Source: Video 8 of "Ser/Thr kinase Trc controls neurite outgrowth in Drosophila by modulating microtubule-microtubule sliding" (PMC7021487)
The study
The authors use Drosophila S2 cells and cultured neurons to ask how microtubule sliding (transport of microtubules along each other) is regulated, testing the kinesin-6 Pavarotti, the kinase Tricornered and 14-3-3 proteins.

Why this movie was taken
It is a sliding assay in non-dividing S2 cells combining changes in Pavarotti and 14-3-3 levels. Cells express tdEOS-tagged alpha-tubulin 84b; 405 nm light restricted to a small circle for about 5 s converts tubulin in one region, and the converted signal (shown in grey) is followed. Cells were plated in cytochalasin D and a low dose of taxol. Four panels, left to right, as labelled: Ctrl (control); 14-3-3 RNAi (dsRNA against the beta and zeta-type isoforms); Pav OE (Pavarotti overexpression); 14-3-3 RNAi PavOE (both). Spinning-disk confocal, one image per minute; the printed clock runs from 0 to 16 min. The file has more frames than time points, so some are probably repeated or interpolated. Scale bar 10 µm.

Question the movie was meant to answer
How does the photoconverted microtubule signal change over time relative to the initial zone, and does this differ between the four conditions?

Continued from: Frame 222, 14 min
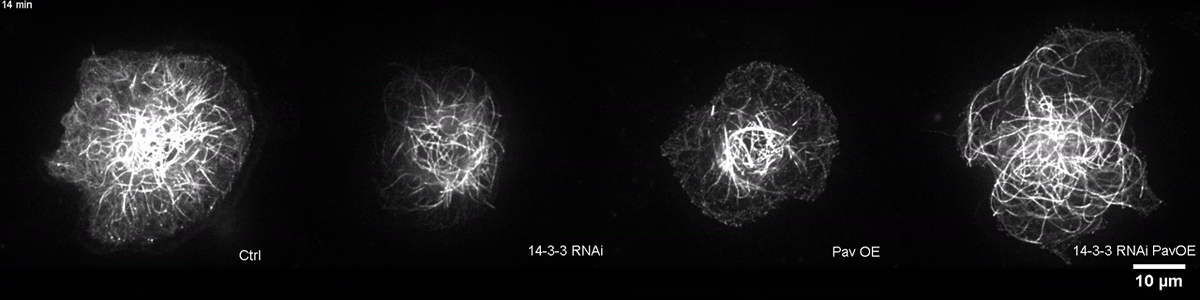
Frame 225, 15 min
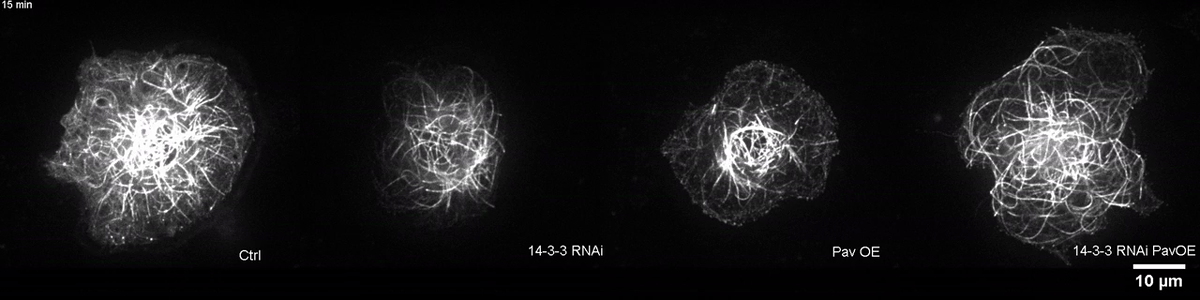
Motors are still re-bending the double-treated cell's microtubules after 15 minutes, so its sliding has not run down as the mark dispersed. The tight coil that appeared above the core a minute ago is gone, with straighter filaments and shallow arcs in its place, so such coils can be short-lived snags rather than stable structures. Below the core, a rounded loop about 5 µm across now stands where crossing filaments lay, and on one flank a broad smooth arc gives way to straighter filaments meeting at sharp angles. Several bright ends at the lower corners of the cell keep their positions while filaments just inside them rearrange. Those ends are probably held at the cortex or in thin processes, giving sliding filaments something to buckle against.

The control fans more curved filaments through its upper cytoplasm, and the 14-3-3 RNAi microtubules keep shifting, with slightly more of them beyond the old rim. The Pav OE ring and both short rods stay put, but the loops below it bow farther toward the margin, so restraint there is strong without being complete.

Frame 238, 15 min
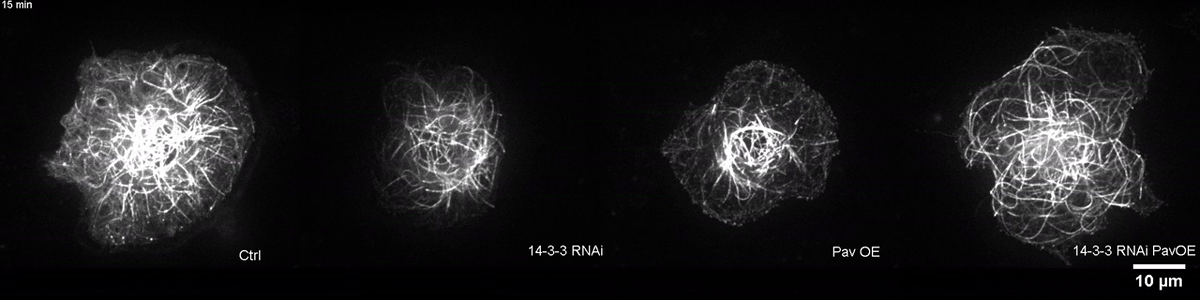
The microtubules have not advanced in biological time: the clock still reads 15 min and filaments in all four cells keep their positions and curvature. This repeated time point says nothing about motor activity and adds no evidence for restraint in the Pav OE cell.

The held image does help in reading the 14-3-3 RNAi cell. On the flank opposite its brightest bundle, dim curved microtubules extend roughly 5 µm beyond the bright array, so the cell has cytoplasm there that strongly marked polymer has barely entered. Its limited spread on this side therefore reflects slow export rather than lack of room. The dim filaments could be polymer grown from diluted converted dimers, or unconverted background.

In the Pav OE cell, a fine network likewise fills the cytoplasm out to the margin, so its bright ring is not confined for want of neighbouring microtubules to slide against.

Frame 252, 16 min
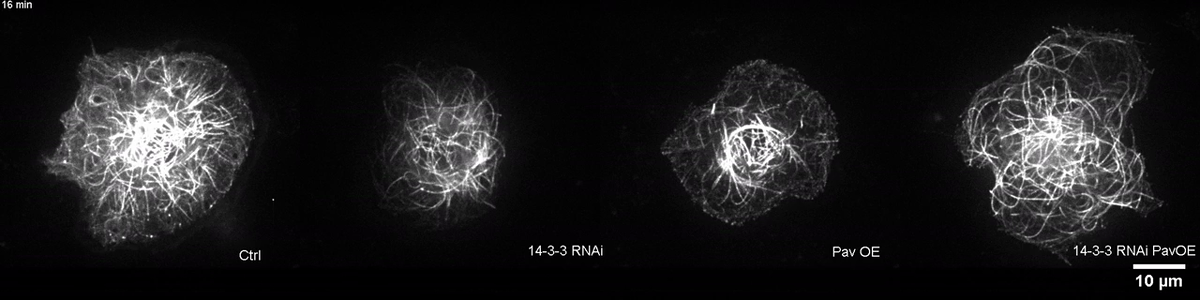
Motors are still rebuilding the double-treated cell's array at the last time point. The rounded loop below the core gives way to nested, open arcs. Above the core, straighter ends are replaced by narrow loops, and long curved filaments reach further through the upper lobe. Near the lower corners, bright filaments stay close to their earlier positions, again suggesting local attachment.

In the Pav OE cell, a broader bright arc now caps the ring and its interior filaments shift. The first rod near the margin stays while the second turns and lies about a micrometre farther out, and curved filaments still loop out below. Excess Pavarotti therefore probably limits export without freezing the array. The control disperses a little further, and the 14-3-3 RNAi microtubules mostly reorient around a core that has loosened well beyond its starting state.

After 16 min, marked polymer fills the double-treated cell to its margin. In the Pav OE cell most bright polymer is still central, with only a few filaments and rods beyond. This fits 14-3-3 helping Pavarotti act as a brake, but with one cell per condition and expression levels not shown, it needs quantification across cells.

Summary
Motors, probably kinesin-1 according to earlier work, move whole microtubules through interphase S2 cytoplasm, and Pavarotti is thought to restrain this. At 0 min, converted tubulin marks a compact central zone, about 12–17 µm across, in each cell. In the control, soluble converted tubulin probably spreads first, as a haze that fills the cell by 1 min and then stays nearly constant. Its marked microtubules leave more slowly, fanning through much of the cell by 13–16 min. In the double-treated cell, a first bright filament bows out at 1 min and many follow by 2 min; they curl into loops by 9 min and line the margin by 10–12 min. Their rapid movement and re-bending support transport over growth. The Pav OE array changes least from minute to minute and remains a central ring at 16 min, but it is not frozen: from about 10 min filaments project from its flanks, loops bow out below it, and two short rods and a straight filament lie far from the ring. The 14-3-3 RNAi array loosens steadily, and from about 5 min some of its filaments lie beyond the original rim, though several micrometres of cytoplasm stay sparsely marked.

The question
The movie answers this partly. Bright filaments outside the initial zone cover about 120 µm² by 16 min in the double-treated cell and 90 µm² in the control, against about 20–26 µm² in the 14-3-3 RNAi and Pav OE cells; dimness and partial defocus may lower the 14-3-3 RNAi value. The contrast between Pav OE and double treatment is already clear at 5 min (about 9 against 48 µm²). The Pav OE and 14-3-3 RNAi cells differ less in net export than in mobility: filaments change place more from one minute to the next in 14-3-3 RNAi, and its core loses more signal. Minute-to-minute change is greatest in the double-treated cell, then control, 14-3-3 RNAi and Pav OE. This fits excess Pavarotti braking sliding in a way that needs 14-3-3. It does not show that 14-3-3 loss alone increases sliding above control; in these two cells the control moves more. Zone size, brightness and saturation differ, and one cell per condition, without protein levels, cannot establish the effect.

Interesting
1. The Pav OE microtubules form a persistent ring around a dimmer centre. Excess Pavarotti may crosslink them, since Pavarotti bundles microtubules strongly (PMC4838857), or they may encircle the nucleus. The persistence is clear, the cause uncertain. Imaging tagged Pavarotti with a nuclear marker, then severing the ring with a laser, would test both.

2. The double-treated cell's filaments coil and straighten within minutes, while some ends near the margin hold their positions. Local anchors may turn sliding into buckling. I am confident of the bending, less so of the anchors. Faster imaging, kinesin-1 depletion and laser cutting near the held ends would test this.

3. The control's haze appears within a minute, is nearly twice as strong as in the 14-3-3 RNAi and Pav OE cells, and hardly changes afterwards. Its steadiness argues against much net incorporation into polymer or bleaching. The cell may hold a larger soluble tubulin pool, or more tubulin may have been converted in it, as its larger, saturated zone suggests. I have low confidence in either. Matched conversion doses and biochemical separation of soluble tubulin from polymer would distinguish them.

